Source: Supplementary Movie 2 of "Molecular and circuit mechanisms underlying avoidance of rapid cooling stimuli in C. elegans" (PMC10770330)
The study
The authors put freely moving worms on an agar plate over a Peltier cooling device, lower the temperature at set rates within the physiological range, score locomotion as forward, pause, reverse or turn, and test which neurons and circuits are involved.

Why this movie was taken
It is part of the basic description of behaviour at different cooling rates. One wild-type day 1 adult, cultivated at 20.5 °C, is filmed through a stereomicroscope, with no fluorescent marker. Cooling is applied while the worm is crawling forward: from 20.5 °C to about 15 °C at 2.7 °C/s, starting roughly 3 s into the recording. Yellow text gives the current cooling rate, red text the authors' label for the locomotion state, and the inset at lower right plots temperature (°C) against time (s). The dashed cyan outline marks an area labelled 'Bubble atomizing', a visible sign of cooling and not part of the worm. The printed clock runs from 0 to about 18.2 s. No scale is given.

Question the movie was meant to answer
Does the worm's locomotion change when the temperature falls quickly, and if so, how and when?

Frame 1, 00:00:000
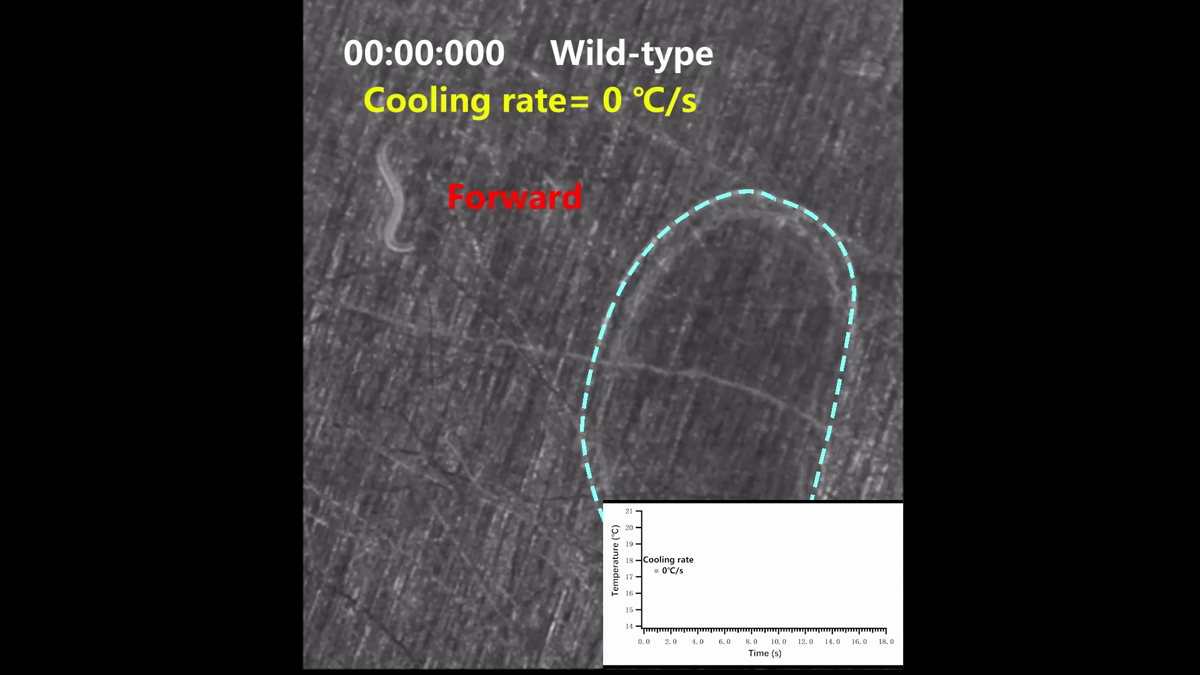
This adult worm is an ectotherm about a millimetre long, so its whole body, neurons and muscles included, should follow the agar temperature almost at once. From other work, it crawls by passing dorsoventral bends along the body: cholinergic motor neurons contract muscle on one side while GABAergic neurons relax the other. Interneurons such as AVB favour B-type motor neurons and forward travel, whereas AVA favours A-type motor neurons and reversal. Thermosensory neurons, including AFD, which keeps a memory of cultivation temperature, feed into this network and bias the choice between running, pausing, reversing and turning.

The experiment asks whether a drop of about 5.5 °C, delivered in roughly 2 s, overrides an ongoing forward run. A change could come from sensory signalling, or from cold directly slowing muscle and neurons; one wild-type animal cannot separate these.

For now the worm is at its cultivation temperature, with no cooling applied, so this is its baseline. Its body holds a smooth S-shaped bend, with one end curled more tightly, as expected of muscles alternating along a crawling animal. The authors score it as forward; a single still cannot confirm movement, or show for certain which end is the head.

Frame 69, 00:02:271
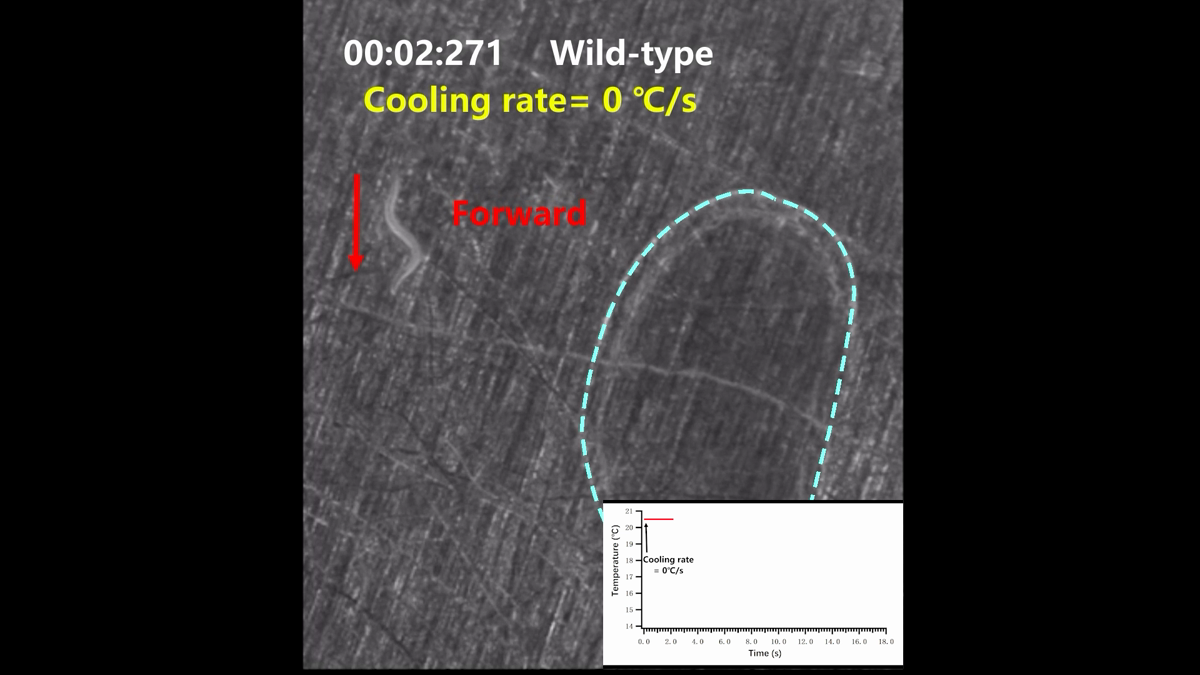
The worm is crawling forward at its cultivation temperature, driven by a bending wave that starts at the leading end and travels toward the trailing one. Over 2.3 s the leading tip uncurls, straightens and swings across to bend the opposite way, while the bend that lay just behind it shifts well back along the body. The whole animal advances by about a third of its length. Because travel is opposite to the wave, the leading end is very likely the head, settling the earlier uncertainty and supporting the authors' forward score.

Underneath, head and neck motor circuits probably set each new bend, and B-type motor neurons, sensing the curvature ahead of them, hand it tailward, as known from other work.

The temperature trace stays flat at 20.5 °C and no pause or reversal appears, so motor output is intact just before cooling. This baseline is short, so spontaneous switching later remains possible.

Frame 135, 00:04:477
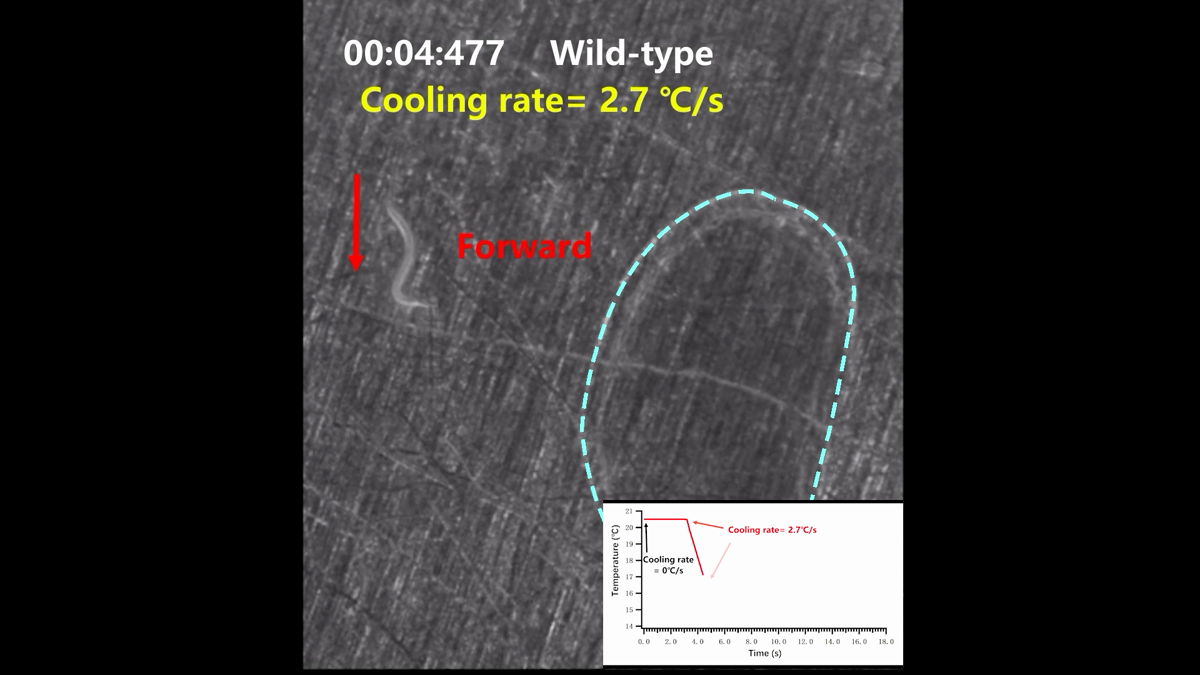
The worm halts briefly and then runs forward again, so its forward motor state stops and restarts while the agar is only beginning to cool. From about 2.0 to 3.3 s, almost all of it at 20.5 °C, the tail and body bends stay fixed on the agar and only the head tip swings to and fro, as in foraging. The agar starts to fall at about 3.2 s, reaching about 17 °C by 4.5 s. From 3.3 s the head sweeps across and lays down a sharp new bend, while the body slides through the earlier bend and advances about a quarter of its length in 1 s, with no backing up.

This animal can therefore stop for about a second without any cooling, which makes a short halt weak evidence of a cold response. Muscles and motor neurons still work at full pace about 3.4 °C below baseline, which argues against an immediate cold block. Some thermosensory signalling has probably begun, though AFD would more likely quieten than fire: in other work warming raises its calcium and cooling lowers its cGMP (PMC9725164). A sensor excited by the drop would be needed to trigger avoidance.

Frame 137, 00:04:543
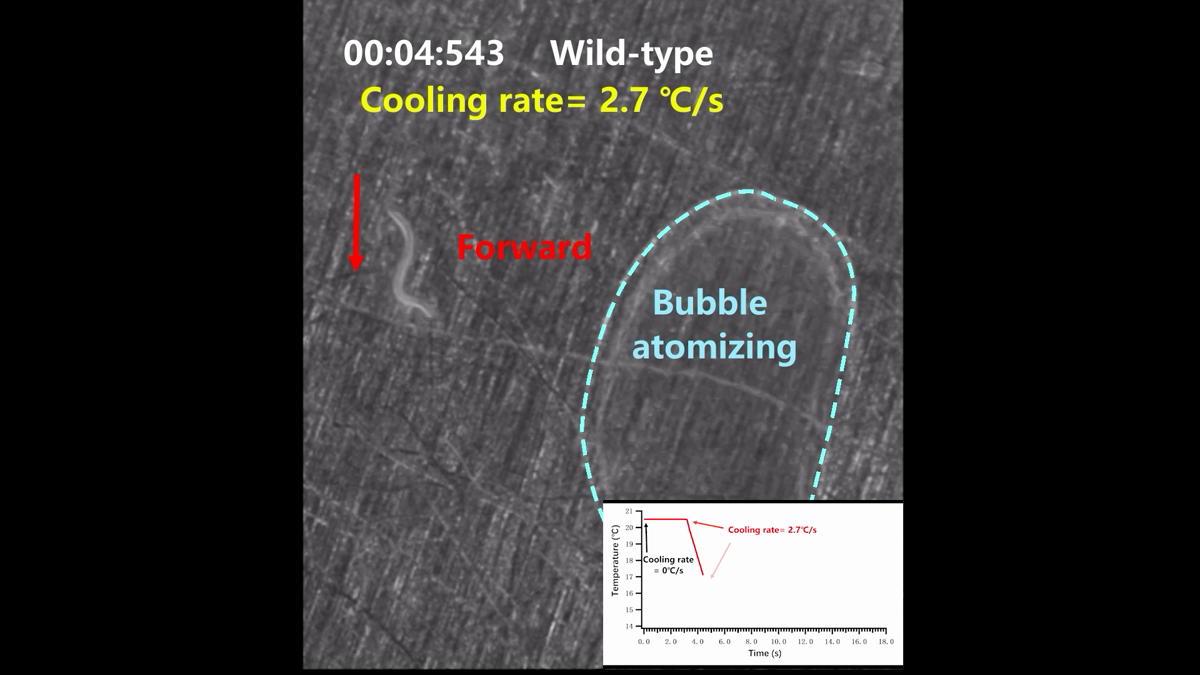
The worm is still in its forward motor state about 1.3 s into the ramp, with its head steering. The head tip unbends from its sharp hook and reaches ahead by roughly 8% of body length, while the tail and the main bends hardly shift. Head and neck muscles are therefore reshaping the front of the wave, and there is no sign yet of the pause or reversal that a switch toward AVA would bring.

The step is no burst of speed: the camera supplied a new image only about four times a second, so the change built up over about 0.25 s, an ordinary pace for a head swing. It cannot be read as a cold-evoked acceleration.

The plotted temperature is still near 17 °C, while the haze labelled as bubble atomizing confirms that the surface is cooling. Thermosensory input is therefore probably still building, with the outcome undecided.

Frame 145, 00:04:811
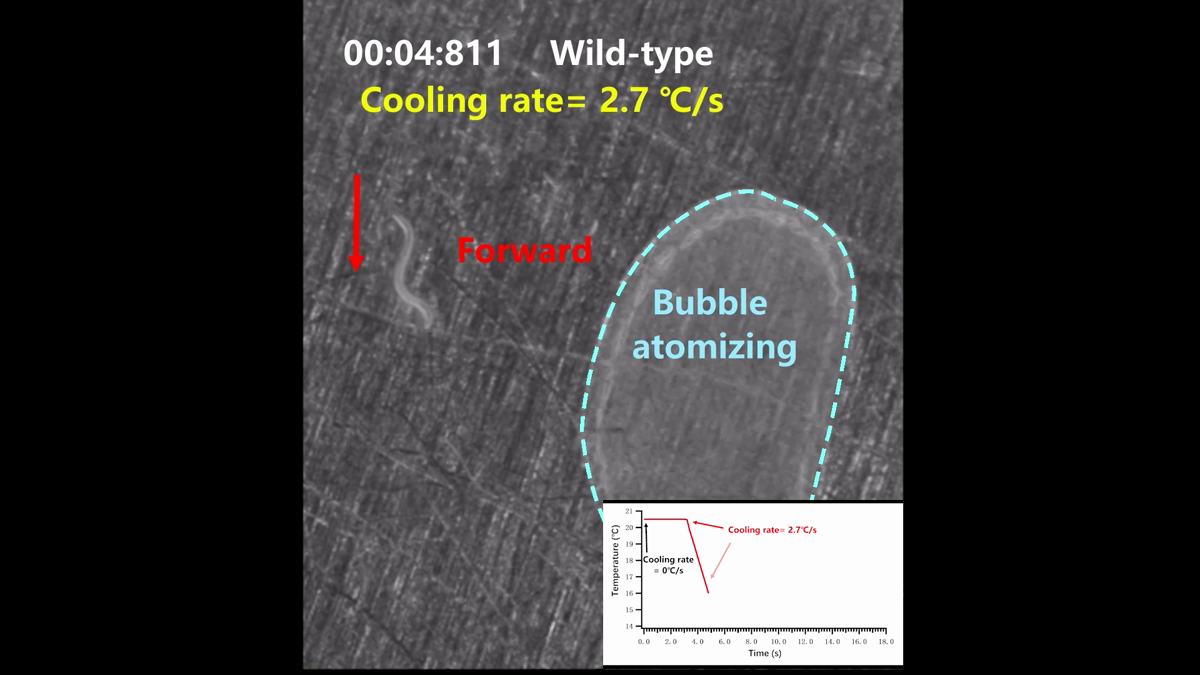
The worm remains in its forward motor state at about 16 °C, roughly 4.5 °C below its cultivation temperature and 1.6 s into the ramp. Its head advances and swings out of its sideways bend toward the direction of travel, while the tail follows along the body's track by a smaller amount. Head muscles are therefore still steering and the trailing body still propels, which further weakens the idea that cold alone quickly stops contraction. No backing up suggests a switch to AVA-driven reversal.

The worm barely changes until the end of this interval, then shifts in one step together with an abrupt thickening of the haze. This supports held video images, rather than a brief pause and lunge, so speed cannot be judged reliably here.

Because the haze reflects the cooled apparatus, it gives no readout of neural activity. Thermosensory neurons have probably registered the drop, but any signal they send has not visibly ended the run.

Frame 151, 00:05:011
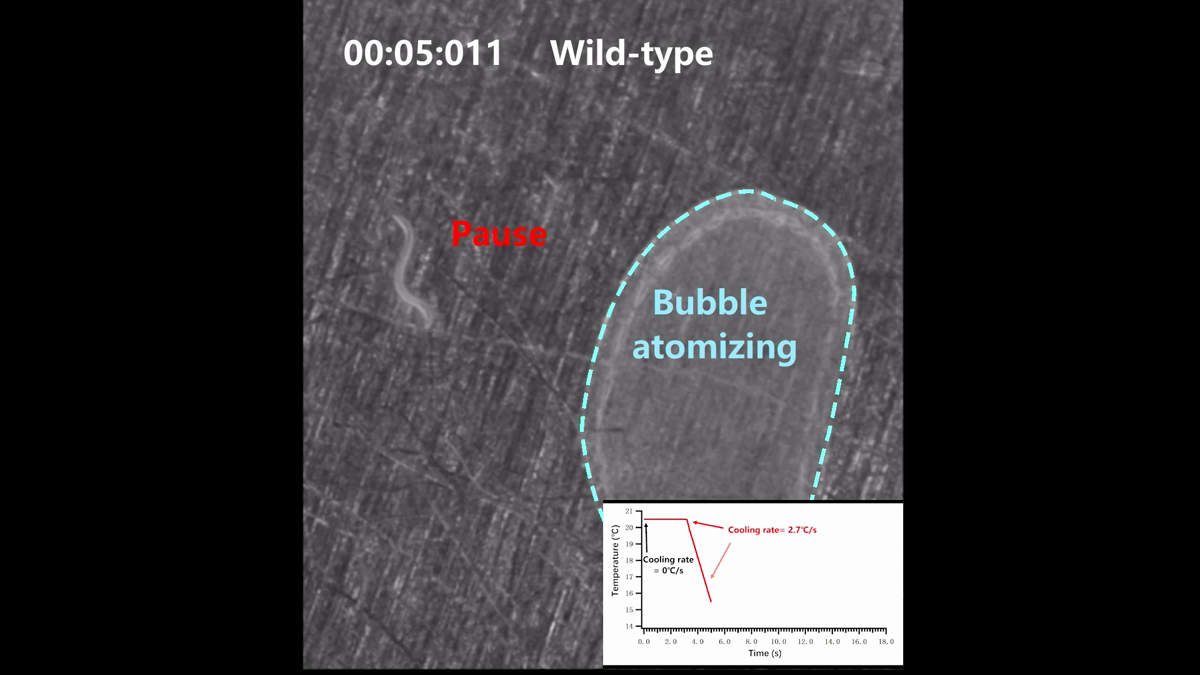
The authors now score a pause, about 1.8 s after cooling began and with the agar near 15.5 °C, but the worm's own motor state cannot yet be read. Its head, tail and body bends keep their places through these 0.2 s only because no fresh camera image falls within them. The run may have ended, or the animal may still be sliding forward as it was just before.

If the pause is real, it probably reflects falling AVB-driven forward output before AVA has gained control, or active inhibition by a stop neuron such as RIS, which halts movement while muscle tone is kept in other work (PMC6736843). Cold-slowed muscle could look the same; vigorous movement in the cold would favour a circuit switch.

The rate label disappears here, yet the plotted temperature is still falling steeply, so the end of cooling is not the trigger for this label. Accumulated cooling, low temperature or a spontaneous stop remain possible.

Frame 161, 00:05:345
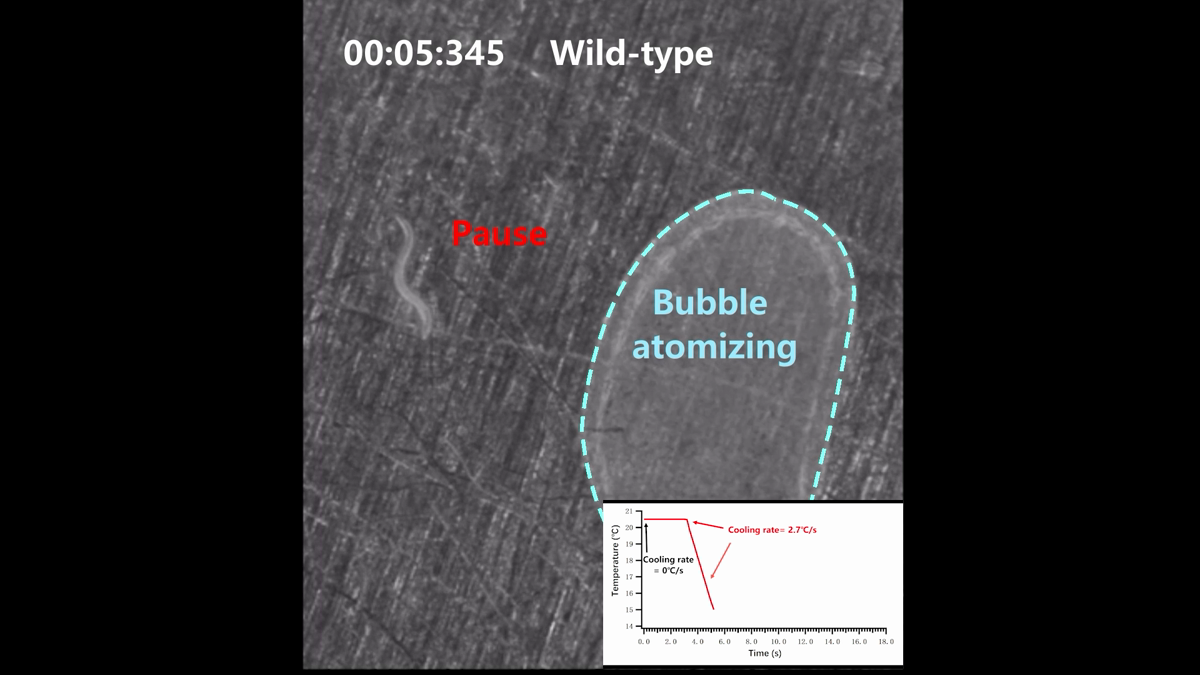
The worm's forward crawl dies out here rather than having stopped when the pause label appeared. In the first fresh image, at about 5.05 s, the head end has slipped onward by about 8% of body length while the tail hardly follows; in the next, at about 5.3 s, almost nothing more has moved. The main bend keeps its place on the agar and there is no backing up. Forward drive therefore ends within roughly a quarter of a second, about 2 s into the cooling.

The agar cools on to about 15 °C by 5.2 s, so the run ends while the temperature is still falling. Thermosensory signals may be lowering AVB-driven output without AVA having taken over. Cold-slowed muscle remains possible, although the worm was moving at full pace only a second earlier, and it had already halted once before any cooling, so chance also remains open.

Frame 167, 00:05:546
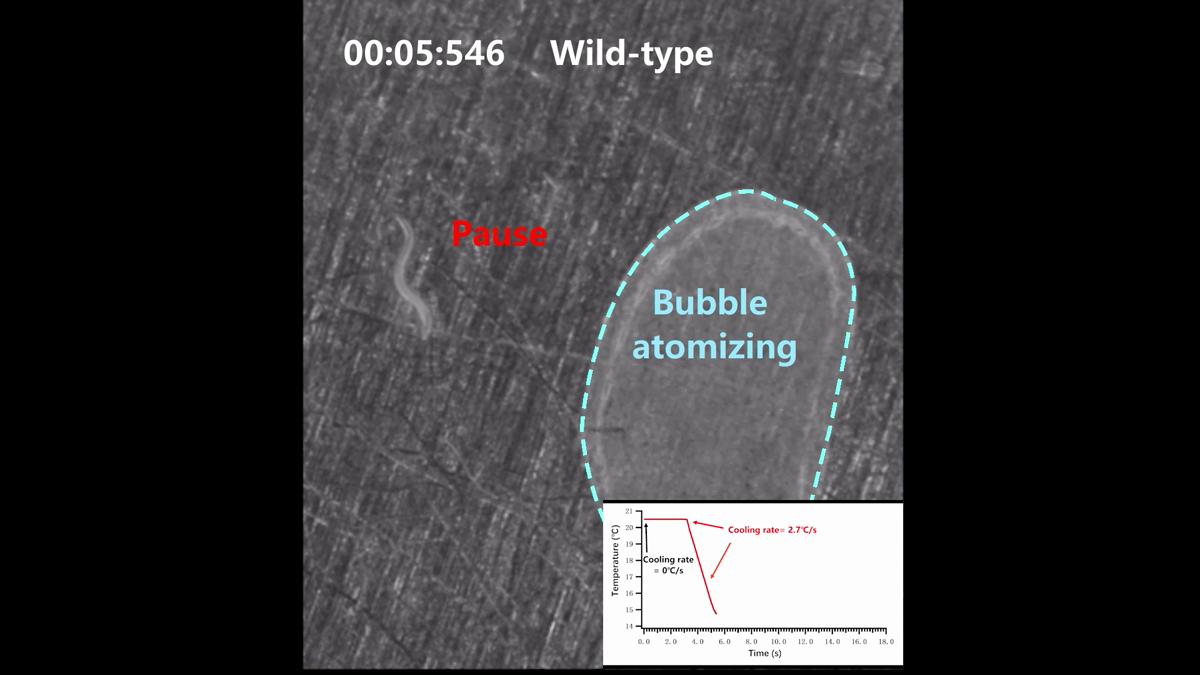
The worm now seems to have truly stopped. Its head, tail and body bends all keep their places on the agar, so no bend is travelling along the body in either direction. Held video images made earlier stillness unreliable, but the haze changes at the end of this interval, marking a fresh image, and the worm is still where it was. That supports the authors' pause score, although 0.2 s is too short to show how long it lasts.

The S-shape is kept, with no visible slackening, which suggests that alternating muscle tone persists while wave propagation is arrested. Forward AVB drive has probably fallen without AVA taking over, or a stop neuron such as RIS is active; cold-slowed muscle would look similar.

The agar reaches about 14.8 °C and its fall is starting to slow. The pause label came before this levelling, so the end of cooling is unlikely to have triggered the stop.

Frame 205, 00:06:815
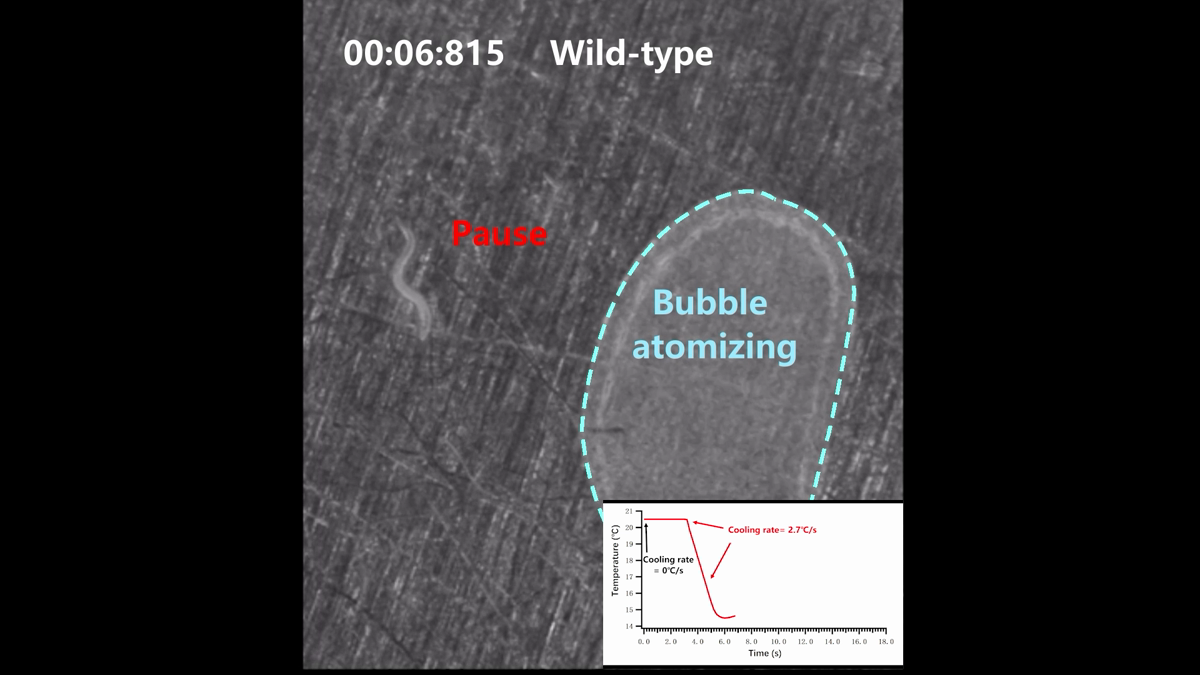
The worm holds its pause for another 1.3 s, so forward motor output is strongly suppressed rather than briefly interrupted. At its baseline pace it would have advanced by nearly a fifth of its length. Instead the head stays within about 2% of body length while the tail is drawn up by about 6%, slightly deepening the S-shaped bends, and no bend travels along the body. The head is quiet too. During the halt before cooling its tip kept swinging to and fro, whereas now it holds one angle. This pause therefore looks like a fuller arrest, of head steering as well as body propulsion, which fits a stop neuron such as RIS but does not identify it.

The agar reaches its minimum of about 14.5 °C near 6 s, then rises slightly, yet the worm does not resume, so keeping the pause does not require continued cooling. Low temperature itself could also hold the worm still. The preserved curvature and the small tail adjustment argue against flaccid muscle, but not against cold-slowed muscle. Vigorous movement while the agar remains this cold would favour circuit control.

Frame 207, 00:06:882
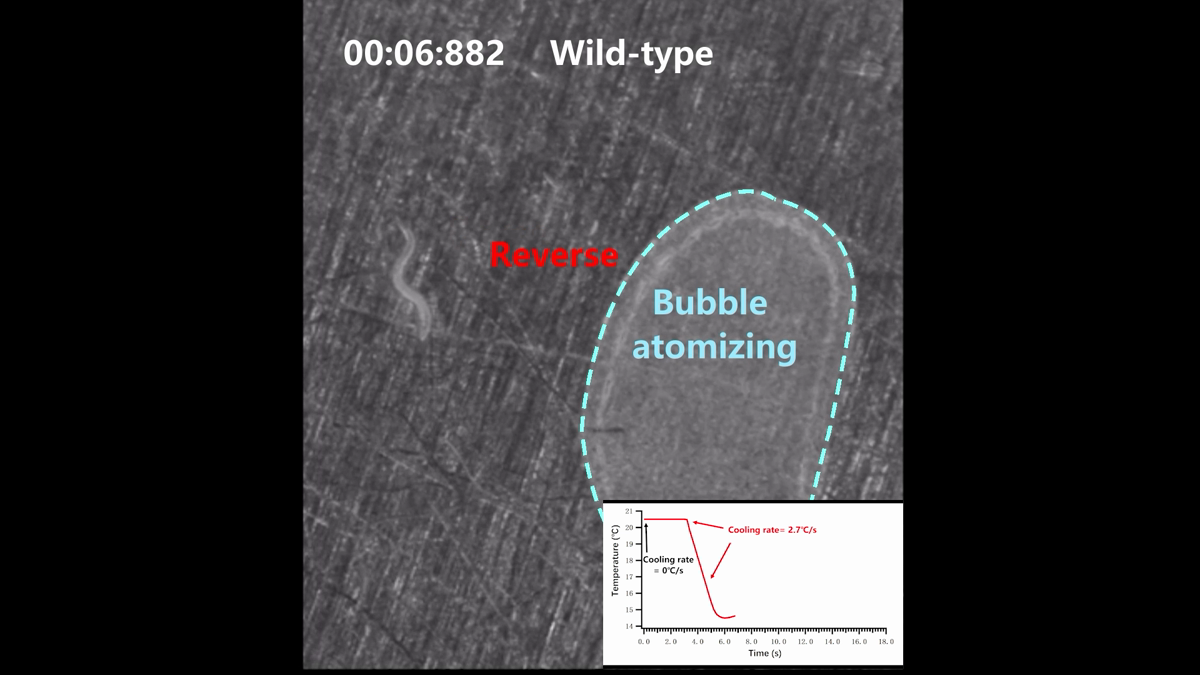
The worm may be leaving its pause for backward crawling: the authors now score a reversal, about 3.7 s after cooling began. The animal itself has not visibly moved, however. Over 0.07 s its ends and S-shaped bends keep their places on the agar, with no bend passing headward and no tail-first travel. At its baseline pace it would shift by only about 1% of its length in this time, so the stillness does not contradict the label.

If backing up follows, AVA has probably gained control and shifted drive from B-type to A-type motor neurons, making the pause, scored for nearly 2 s, a transitional state between forward and reverse. The agar is still near 14.6 °C, so a brisk reversal now would argue against cold-slowed muscle as the cause of the stop. Because cooling has already given way to slight rewarming, delayed cooling signals, the low temperature, the rewarming or a spontaneous switch could each be the trigger.

